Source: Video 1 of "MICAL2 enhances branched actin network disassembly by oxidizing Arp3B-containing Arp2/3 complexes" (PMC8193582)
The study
The Arp2/3 complex is a seven-protein machine that starts new actin filaments from existing ones. In mammals its Arp3 subunit exists in two forms, Arp3 and Arp3B. The authors compare the two forms using purified proteins and vaccinia virus-infected cells.

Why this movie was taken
It is the purified-protein part, with no cells. Actin (0.6 µM) is mixed with 2.5 nM recombinant human Arp2/3 complex made in insect cells, and with 50 nM GST-human WASp-VCA, a fragment that activates the complex. Both complexes contain ARPC1A and ARPC5. Left panel: complex with Arp3. Right panel: complex with Arp3B. Actin is seen in greyscale by TIRF microscopy, which images only a thin layer next to the glass; the fluorescent label is not stated. One image every 5 s according to the caption; the printed clock runs from 60 to 800 s. Scale bar 15 µm.

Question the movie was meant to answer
How does actin assemble over time with each form of the complex, and do the two panels differ or not?

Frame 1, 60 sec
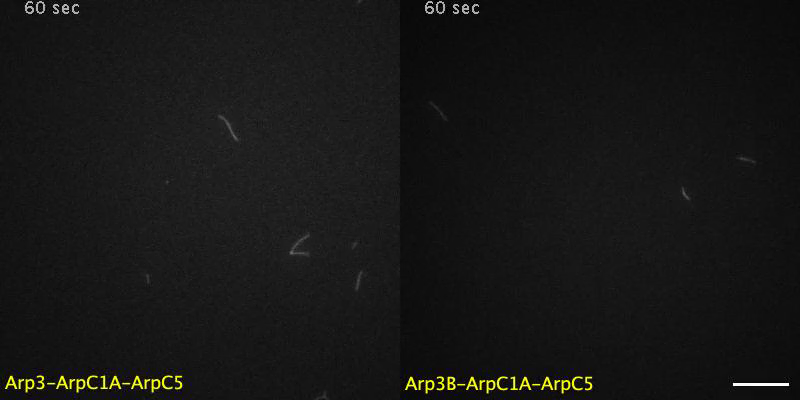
The system is a minimal version of the branched actin network that cells build to push membranes. Actin monomers nucleate poorly by themselves, so filaments start rarely. WASp-VCA delivers actin to the Arp2/3 complex and helps switch it on. On the side of an existing filament, Arp2 and Arp3 then act as the first two subunits of a daughter, which is known to grow its fast barbed end away from the mother at about 70°. Each daughter offers new sides for branching, so assembly should be slow at first and then accelerate. With everything else matched, the experiment asks whether exchanging Arp3 for Arp3B alters nucleation and branching.

At 60 s both reactions are in the sparse, early phase: about half a dozen filaments or fragments lie near the glass with Arp3, and three with Arp3B. Most are single and unbranched. One Arp3 pair meets in a V, possibly an early branch, though a bend or chance contact could look the same. The longer filaments, several micrometres, exceed what a minute of growth at 0.6 µM actin normally gives, so they probably began before clock zero or from preformed seeds. Counts this small do not separate the isoforms, and the panels' different backgrounds make brightness a poor comparison.

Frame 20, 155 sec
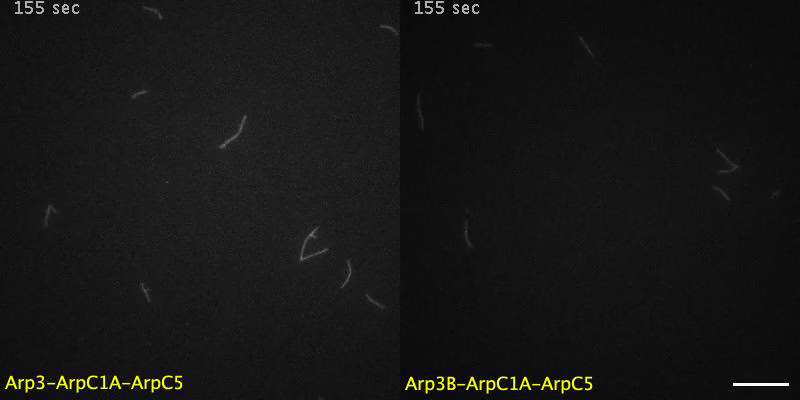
Both reactions are still in the slow early phase, with modest elongation and the first convincing branching. With Arp3, the V-shaped pair stays joined as it turns and flexes, so the arms are probably physically linked, making a branch likelier than the chance contact I left open at 60 s. From about 125 s a short spur persists near the tip of one arm, probably a new daughter; the nearby long single filament grows from roughly 8 to 11 µm, about 0.03 µm per second. Two neighbouring filaments that seemed to meet have separated by 155 s, so contact alone is not evidence of branching.

With Arp3B, a single filament is seen as a two-armed V between 145 and 150 s. The second arm is already several micrometres long, far more than 5 s of growth could add, so another filament or arm entered the thin imaged layer and this is not yet a branch. Several other filaments appear between 140 and 155 s, also too fast for growth, and probably settled from solution. Filament counts (about nine versus seven) therefore partly reflect capture at the glass. Branching by Arp3B is not yet shown, and the isoforms cannot be ranked.

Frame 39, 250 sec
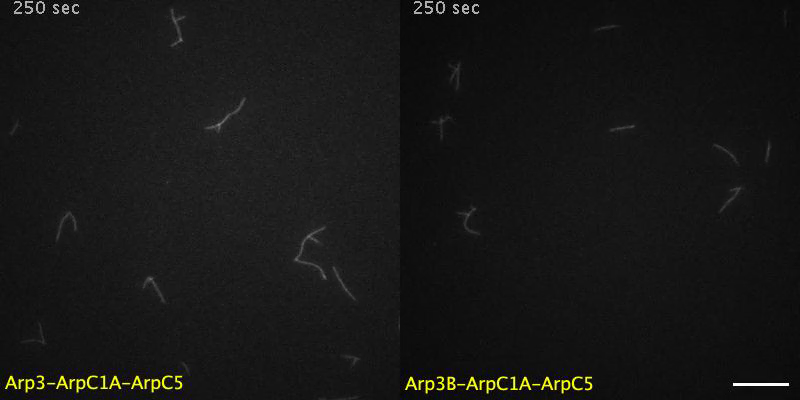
Branching is now clear with Arp3. The longest single filament grows from about 11 to 13 µm, and by 185 s it carries a small fork near one end. This fork survives repeated bending, and the tip beyond it lengthens, so it is probably the fast-growing barbed end. A daughter joined near a young tip would fit earlier reports that Arp2/3 branches form more readily on freshly added actin, though one case cannot show a preference. The V-shaped assembly keeps its spur while its lower arm gains roughly 2-3 µm, so existing filaments still elongate as new ends are added.

Arp3B is now branching too. The forked filament lower in the field carries two side arms from 210-215 s while a drifting fragment is still visibly apart from it, so these arms are not that fragment. The V comes apart by 235 s; overlap is likelier than a lost branch, because unloaded Arp2/3 branches usually last tens of minutes (PMC10903444). Its lower partner nevertheless keeps a short hooked spur at its tip from about 220 s, and an upper-left piece shows a fan of arms by 245 s. Persistent forks are now present in both panels, with similar visible filament (roughly 95 µm with Arp3, 85-95 µm with Arp3B), so no branching difference is apparent.

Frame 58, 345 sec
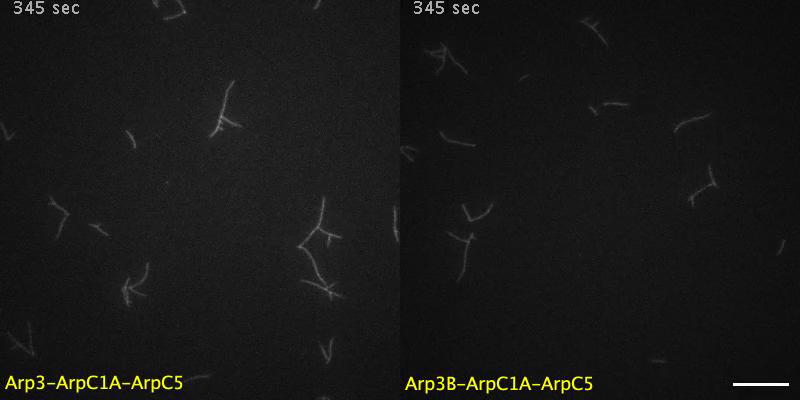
Branching now feeds on itself with Arp3. In the V-shaped assembly, the spur lengthens from about 3 to 6 µm and carries its own side arm from 265-280 s, a probable second-generation branch; a new bud opposite the spur comes into view from about 305 s. The shorter filament lower in the field becomes a cluster of several arms. On the long forked filament, the distance from fork to far end stays near 10 µm, while the other tip and the daughter each gain 2-3 µm. This supports my guess that the barbed end lies beyond the fork. New short buds appear on that growing side from 315 s, again consistent with branching on young actin. The V's lower arm repeatedly meets and leaves its neighbour, so their final crossing is probably overlap.

Arp3B branches as well: the lower forked filament keeps a side arm as it moves, the hooked spur on the right lengthens into a lasting fork, and the upper-left assembly shows several arms. No single Arp3B structure is as large as the Arp3 V, but the fields are close overall, with about 135 against 145 µm of visible filament and some 30 free ends each. There is no sign that Arp3B branches less.

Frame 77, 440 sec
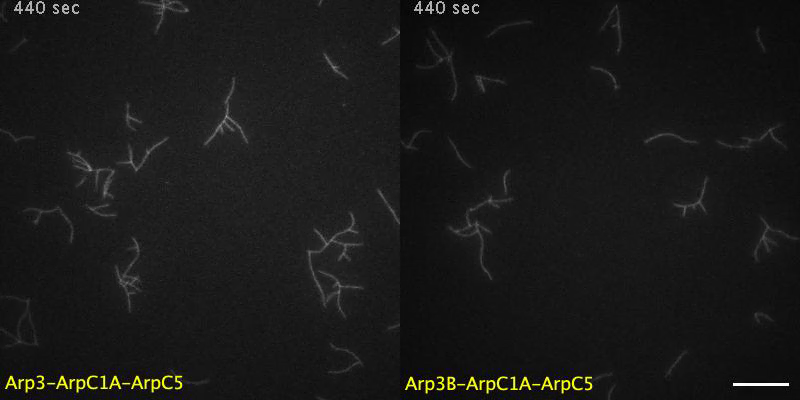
Both reactions are now accelerating: older filament provides branching sites while daughters keep growing. In the Arp3 V-shaped assembly, the bud opposite the spur becomes a clear arm. The spur lengthens from roughly 6 to 9 µm, and by 440 s its side arm ends in a small fork, a possible third generation. On the long forked filament, the fork-to-far-end distance stays about 10 µm until 390 s while the opposite tip and daughter lengthen, further supporting the polarity I inferred. After bending sharply at 375-385 s, that stem breaks between 390 and 395 s. About 4 µm stays on the fork; the other 6 µm hovers nearby and lines up with it at 440 s, so the filament looks whole again. Bending strain or light damage probably cut it. A comb-like structure also enters the imaged layer by 375 s, then gains arms and neighbours, so capture still contributes.

Arp3B assemblies at the upper left and far right carry several arms, although some long filaments remain unbranched. The largest Arp3 clusters look denser, yet the fields hold similar visible filament (about 300 against 320 µm) and free ends. Between 345 and 440 s visible filament doubles in about 80-85 s with both, so Arp3B is keeping pace.

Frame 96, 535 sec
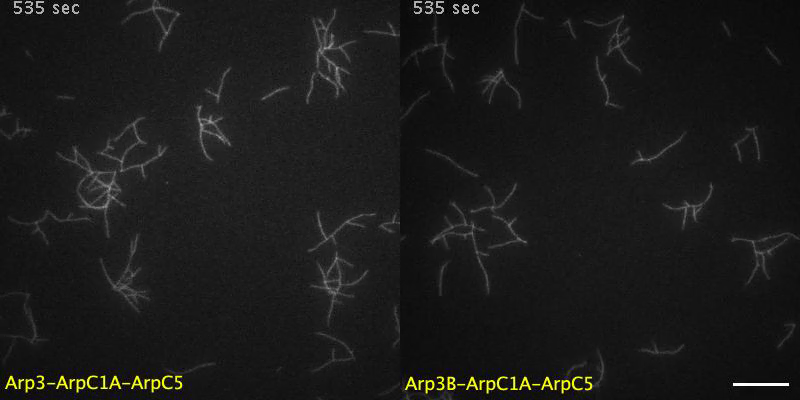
Both reactions keep compounding, and breakage is adding ends. The outer piece of the broken Arp3 stem lengthens from about 6 to 7 µm and, from 445 s, carries a side arm near the end that had faced the fork, as expected if the break exposed a new barbed end. A second filament of similar length beside it from 465 s probably landed from solution, since the stub and first piece lose no length. At 535 s the V's lower arm no longer visibly reaches its joint, but it did at 530 s, so it has probably swung out of the thin imaged layer. The upper-right Arp3 cluster partly rotated into view, then kept adding arms.

With Arp3B, a small fork becomes a comb of several arms, and the lower-left assembly spreads. A long Arp3B filament gains a spur near one end at about 455 s; the stem beyond stays near 11-12 µm while the near tip grows, the same geometry as with Arp3. One unbranched filament grows about 2.6 µm in 80 s, close to Arp3's earlier rate, so the isoforms probably share elongation speed, which barbed ends set. Arp3B shows somewhat less filament (about 480 against 580 µm), an amount Arp3 reached only some 30 s earlier, and free ends are about equal.

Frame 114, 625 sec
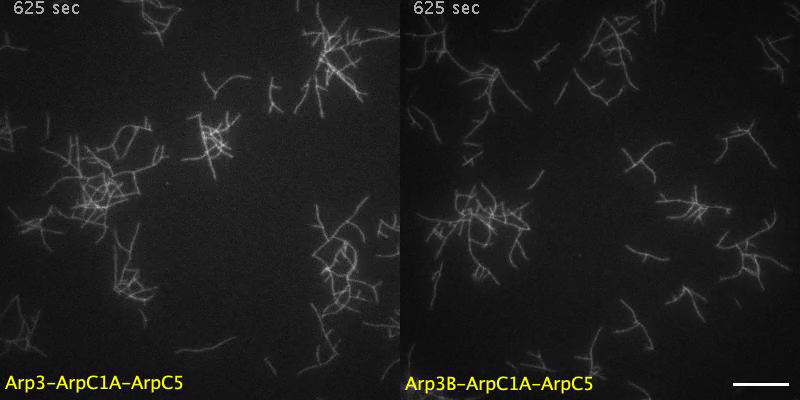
Both assemblies keep compounding: daughters carry daughters, and each added filament offers more sides for branching. Between 535 and 625 s Arp3B's open lower-left assembly fills in to a dense, many-armed network, the small comb becomes a starburst, and a nearly unbranched filament becomes an X-shaped structure. Arp3 clusters also thicken, a short single filament gains branches, and the V's lower arm is back at its joint by 540 s, so it had only left the imaged layer. Neither reaction visibly slows, so actin is probably not yet limiting.

A 15 µm Arp3B filament splits by 550 s into pieces of about 7-8 µm that move independently, lengthen and gain side arms. Breakage therefore occurs with both isoforms, probably from light damage or bending, and can supply new barbed ends.

Some Arp3B gains are still capture: one filament reaches about 10 µm within 15 s. The fields now hold similar visible filament, about 860 µm with Arp3B and 940 µm with Arp3, with nearly equal numbers of free ends. Arp3B is thus at most slightly behind, with no evidence of a different branching mechanism.

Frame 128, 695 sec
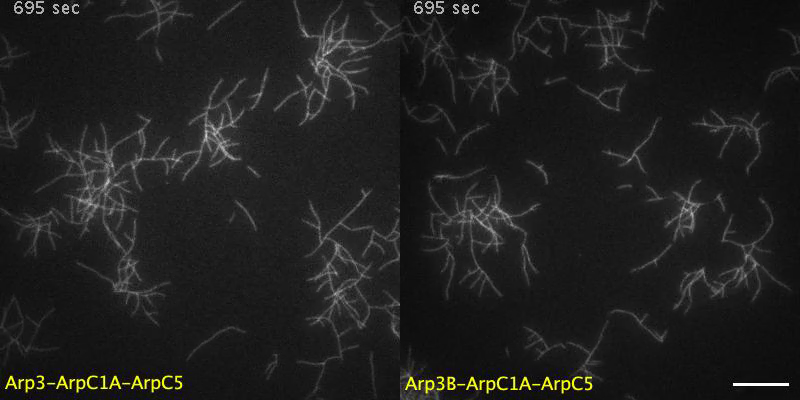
Both reactions are still branching and elongating, and their assemblies are now large enough to reach one another. With Arp3, the middle cluster grows radiating arms and from about 670 s meets the large assembly beside it, whose side arm also gains short branches. Several meetings prove temporary: one Arp3 arm touches a small neighbour at 650-660 s and has parted by 670 s. With Arp3B, the X-shaped structure briefly meets the starburst, and the leg of the upper-right arch touches an arm of the far-right assembly, both around 670 s before separating. Crowding can therefore mimic larger networks, and these contacts are probably overlaps rather than branches.

New branching still accounts for much of Arp3B's gain. Its upper-right arch fills with side arms, the fork at lower right becomes a small comb, and the lower-left network gains longer outer arms. An Arp3 filament about 7 µm long appears between 675 and 680 s, so capture continues there too. The two fields now hold about the same visible filament, close to 1.2 mm each, and similar numbers of free ends, so Arp3B's early shortfall has gone. Neither visibly plateaus, and nothing points to a distinct branching mechanism.

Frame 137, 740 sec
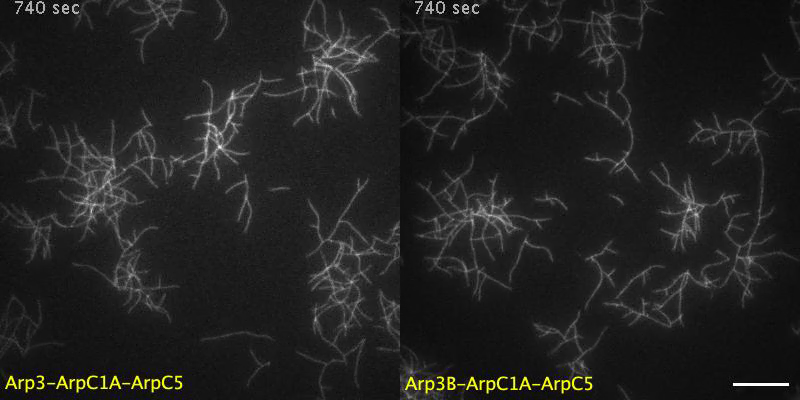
Both isoforms are still building branched networks, while free pieces drift among them and make false joints. With Arp3B, a free filament of roughly 14 µm with one side branch swings against the starburst at 700 and 710 s and is clear of it at 705 and 715 s. It had already been lying free between the networks, so this is overlap, not branch release; by 740 s it lies close to the lower comb. The leg of the upper-right arch likewise lines up end to end with an arm of the far-right assembly at 715-720 s, is apart at 725 s and lines up again from 735 s, making one apparent long stem. A many-forked filament appears nearby by 730 s, too quickly to have grown there. Capture and overlap therefore inflate this area's apparent expansion.

Branching continues as well: a short Arp3B filament keeps a side bud from about 695-720 s, and the starburst gains radiating arms. The lone 7 µm Arp3 filament shows a 4 µm arm at its upper end from 700 s, too long for so short a time, so the arm probably rotated or drifted into view; a second filament then lies across its lower part. Neither reaction plateaus, and the panels hold similar visible filament.

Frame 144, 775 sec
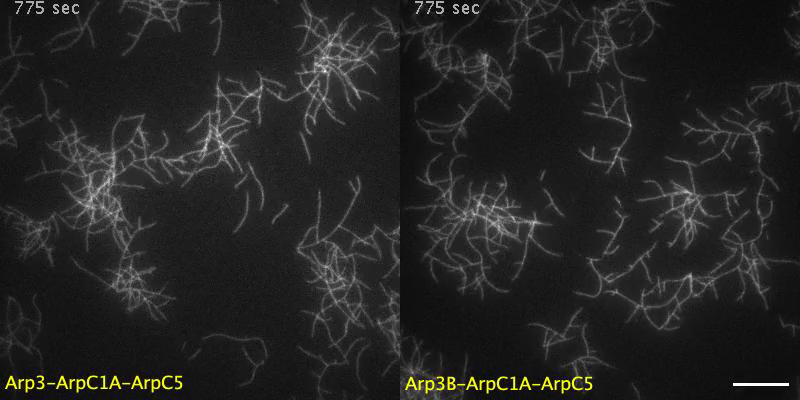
Branching continues with both isoforms, and true branch joints hold while mere contacts come apart. With Arp3, the arm at the upper end of the lone filament stays joined through bending, whereas the second filament across its lower part has left by 750-755 s, returns, and is apart again at 775 s: only the second was overlap. With Arp3B, the apparent long stem below the upper-right arch opens by 760 s where the arch's leg had met the arm of the far-right assembly, so two ends have parted and nothing need have broken. The short filament's side bud persists and at 765-770 s shows arms on both sides; at 775 s only a small stub is visible, probably because the arms tilted out of the imaged layer.

The side-branched Arp3B filament that had touched the starburst remains in view and swings back against one of its arms at 765-770 s, briefly looking like a much longer filament. The Arp3 middle and left clusters stay bridged by a thickening chain of short arms, combining new branches with overlap.

Both fields still fill in without a visible plateau. No clear debranching is seen with either isoform, as expected when unloaded branches last tens of minutes without debranching proteins (PMC10903444), so the movie shows no difference in branch stability.

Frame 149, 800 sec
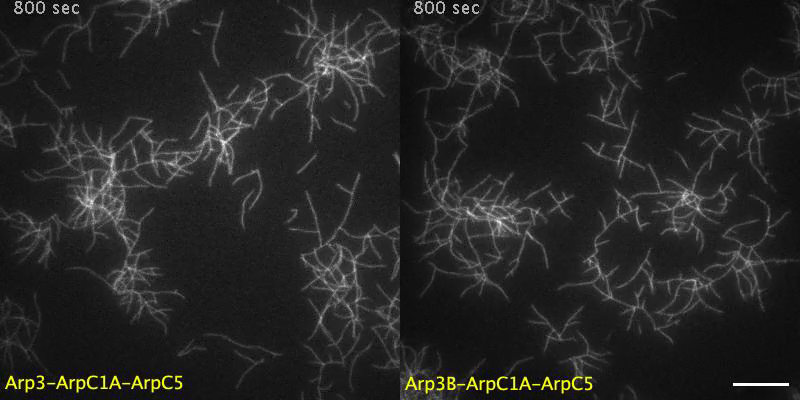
Both complexes are still supporting branched assembly at the end of the recording, but much of the last 25 s is rearrangement. At the earlier elongation rate, an end should gain only about 0.8 µm in this time. With Arp3B, the short side-armed filament beside the lower-left network shows three arms at 780 s and a four-armed cross from 790 s. It already had arms on both sides ten seconds before, so these are existing arms turning back into the imaged layer. Arms also close the gap between the starburst and its side-armed neighbour, probably by overlap. With Arp3, the second filament touches the forked one again at 790-795 s, favouring contact over a true branch.

Neither reaction visibly plateaus. Over the whole movie, both isoforms nucleate daughters that branch again, and the fields end with similar visible filament, about 1.8 mm with Arp3 and 2.0 mm with Arp3B. One field per complex cannot exclude modest rate differences. Any larger difference in cells would probably need factors absent here; one known candidate is MICAL2, which oxidises Arp3B but not Arp3 and promotes loss of its branches (PMC10903444).

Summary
The Arp2/3 complex, switched on by WASp-VCA, starts daughter filaments on the sides of existing ones. Because each daughter can carry further daughters, assembly accelerates. At 60 s both reactions held only a few, mostly single filaments, more of them with Arp3. Convincing branches appeared by 155-185 s with Arp3 and by 210-250 s with Arp3B, and daughters on daughters were clear in both by about 535 s. Some long filaments broke, an Arp3 one at 390-395 s and an Arp3B one by 550 s; pieces then grew and branched, probably from new ends. By 740-800 s both fields contained dense networks touching their neighbours. Neither plateaued, so actin was probably not yet limiting, although late crowding hides overlapping filaments. Some of the increase was not assembly: filaments settled from solution, rotated into the thin imaged layer or overlapped. The joints that later opened were mostly such contacts, and no clear loss of a branch was seen.

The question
The two complexes drive essentially the same course: sparse filaments, first branches, then compounding networks. Arp3B began with less visible filament (about 45 against 65 µm at 155 s) but was within roughly 15% of Arp3 at 250, 345, 440, 535 and 625 s, level at 695 s and slightly ahead at 800 s (about 2.0 against 1.8 mm). Free ends were also similar, and from 345 to 440 s visible filament doubled in about 80-85 s with both. Single filaments elongated at about 0.03 µm per second in both, as expected if barbed ends set that rate. So the panels do not differ in any clear way, and Arp3B is a competent nucleator. The small early shortfall probably reflects how many filaments happened to be near the glass. One field per complex, with capture and crowding, cannot exclude modest differences.

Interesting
1. New branches formed near a growing tip with both isoforms. On one long Arp3 filament (185-390 s) the fork-to-far-end distance stayed near 10 µm, and on one Arp3B filament (from 455 s) near 11-12 µm, while the other side lengthened. This could mean that Arp2/3 favours young, ATP- or ADP-Pi-rich actin. Confidence is low to moderate, from two filaments. Test: two-colour actin pulses, mapping branch position against subunit age for both isoforms.

2. Long filaments broke with both isoforms; the Arp3 stem did so just after bending sharply, and pieces then grew and branched. Fragmentation may therefore add to the acceleration. I am fairly sure of the breaks, less of their cause. Test: vary light dose and oxygen scavenging, and tether filaments.

3. If the isoforms nucleate alike when pure, their difference may lie in disassembly. In other work, Arp3B networks disassemble faster in cells (PMC11316031), and MICAL2 oxidises Arp3B but not Arp3 (PMC10903444); neither this movie nor its mix tests that. Confidence that nucleation is equal is moderate. Test: repeated fields with defined seeds and monomeric VCA, since GST-dimerised VCA could mask differences, then branch lifetimes under flow with and without MICAL2.

